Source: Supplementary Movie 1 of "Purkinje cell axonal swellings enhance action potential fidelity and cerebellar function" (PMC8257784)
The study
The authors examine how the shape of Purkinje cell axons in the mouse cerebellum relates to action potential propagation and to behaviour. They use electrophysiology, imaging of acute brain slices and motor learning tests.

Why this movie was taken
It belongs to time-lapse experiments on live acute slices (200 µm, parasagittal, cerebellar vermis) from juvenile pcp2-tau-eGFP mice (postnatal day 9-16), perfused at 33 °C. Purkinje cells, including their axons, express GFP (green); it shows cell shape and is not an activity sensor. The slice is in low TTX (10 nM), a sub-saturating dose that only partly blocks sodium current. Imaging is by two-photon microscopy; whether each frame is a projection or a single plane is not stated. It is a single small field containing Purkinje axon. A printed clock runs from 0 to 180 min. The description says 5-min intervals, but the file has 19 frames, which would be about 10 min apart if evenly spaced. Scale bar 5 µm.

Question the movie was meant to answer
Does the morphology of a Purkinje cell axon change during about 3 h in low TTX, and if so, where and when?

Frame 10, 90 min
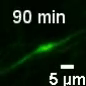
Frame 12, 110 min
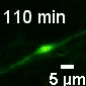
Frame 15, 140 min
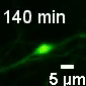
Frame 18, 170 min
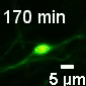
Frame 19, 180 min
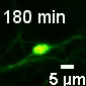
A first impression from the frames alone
A pre-existing varicosity grows into a single torpedo-like swelling within about 90 min, on an unbroken axon. Seen: the site that is already spindle-shaped at 0 min brightens clearly more than the shafts from about 90 min. It widens mainly at 110-130 min and ends as a blunt ovoid about 6.5 µm long and 4 µm wide. Length hardly changes, so the growth is radial. If depth matches width, the outline implies roughly two to three times the starting volume. Known: torpedoes occur on Purkinje axons in disease and transiently in healthy juvenile mice. Inference: a small irregularity may act as a seed where axoplasm or cargo is trapped when sodium current is partly blocked. The movie has no untreated axon, so the drug link is open.

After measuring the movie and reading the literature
Axon swelling grows; its "seed" is unproven
In the one nerve fibre filmed, a single blunt swelling appears over three hours in low TTX, as the paper already reports, but whether it grew from a spot that was already thick at the start cannot be told because the depth in view changes during the film.

Three tests would decide this finding: volume from z-stacks, frames before the drug, and many axons scored against random shaft positions. None can be run on one small field with one axon. The tests that could be run support growth only partly and do not support the seed.

What is seen is simple. A bright, spindle-like spot at the start becomes a blunt ovoid by 180 min, and the axon stays traceable on both sides. The half-maximum body is 6.0 by 2.2 µm at 0 min, 6.7 by 2.2 at 90 min and 6.7 by 3.8 at 180 min. Most widening falls at 110-130 min, with a second step after 160 min; brightening leads at 90-100 min. A second method also gives widening, 2.1 to 3.4 µm.

Focus is the main worry. A background streak is replaced between 40 and 60 min, and a fibre beside the swelling emerges at 110-120 min. I first took the steady shaft width as a guard against drift. A model showed that it is not: a fixed ovoid bulging to one side of its shaft can brighten about threefold and widen about 1.3-1.4-fold while shaft width stays constant. The measured widening, 1.6-1.7-fold, is larger, so real growth remains the better reading, but volume cannot be trusted; green also clips from 100 min.

The seed fares worse. The early spot is thicker than the left shaft, yet it is the widest of four stretches in only 1 of 6 early frames. Its contrast falls from 4.2 to 2.7 by 80 min, and the brightest point moves about 10 pixels and back. It may be a true thickening, the swelling out of focus, overlapping fibres, or a swelling already begun.

The source paper reports the growth and cites this movie. New swellings rise in low TTX but not significantly without TTX or in high TTX; zero calcium or 1 mM nickel blocks them, whereas 100 µM nickel only partly reduces them, without significance. Starting volume was not different from neighbours in 8 axons, a small sample. Of two printed low-TTX series, neither shows a clear bulge at the site at 0 h, one being uncertain. An earlier paper from the same laboratory describes small varicosities on younger Purkinje axons, distinct from torpedoes.

So growth is probable here and already published. The seed is a hypothesis from one axon, and its mechanism is untested.

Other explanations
1) Mostly focus drift onto an already large ovoid: about 20% (raised after the model). For: changing background fibres; an eccentric body reproduces the brightness change with constant shaft width. Against: modelled width change is smaller than measured; the model's shaft peaks midway about 1.5-fold, whereas measured left shaft rises only to 66 and dips to 44; the paper finds true volume growth in reconstructions of other axons. Untested: needs the z-stack.
2) The early 'varicosity' is the future swelling out of focus, or overlap of blurred fibres: about 45%. For: early shafts are blurred (left 2.5 falling to 1.8 µm by 60 min), the spot is tilted differently, contrast falls before growth, a second fibre is later resolved alongside. Against: the bright area stays within about 10 px (4 µm) throughout.
3) Swelling already begun before the clock starts (slicing or drug): about 25%. For: a few swellings are counted without TTX (1.45 per 100 cells). Untested: no pre-drug frame.
4) Display scaling or bleaching: under 5%; background median stays 14-17 and shafts do not scale with the swelling.
Numbers 2 and 3 concern the start, 1 and 4 the growth, so they do not sum to 100%.

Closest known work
PMC8257784 (source, opened): nearest; same movie, same growth, with controls. Left over: only whether the local site is already thick at time 0, which neither the paper's volume comparison nor this movie resolves. PMC5089982 (opened in passages): developmental torpedoes in healthy juvenile mice; first-week Purkinje axons bear multiple small varicosities, separated from torpedoes by size; the passages read describe no time-lapse of one becoming the other. PMC7886671 (opened by keyword only, hits only in the reference list; abstract): mechanical stress makes varicosities rapidly and reversibly; different cause. PMC9406316, PMC6131297, PMC7508847 (abstracts only): mechanics, activity or calcium and axon diameter or spheroids; background only.

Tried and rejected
Steady shaft width as proof against focus drift: rejected after a defocus model. Axis-following kymographs to show one continuous seed: came out against it, with the brightest point wandering and contrast falling. Width ranking of the early spot: widest in only 1 of 6 early frames. Landmarks and phase correlation to fix axonal position: the landmark itself is replaced between 40 and 60 min. Central line profiles with crude clipped-range repair: contour dependent (1.9-3.0 µm). Movie 2 as control: not a time-lapse. Repeated frames: none (smallest difference 1.36). The printed clock steps by 10 min, unlike the stated 5 min. Tests needed but impossible here: z-stack volume, pre-drug frames, and many axons scored blind against random shaft positions.

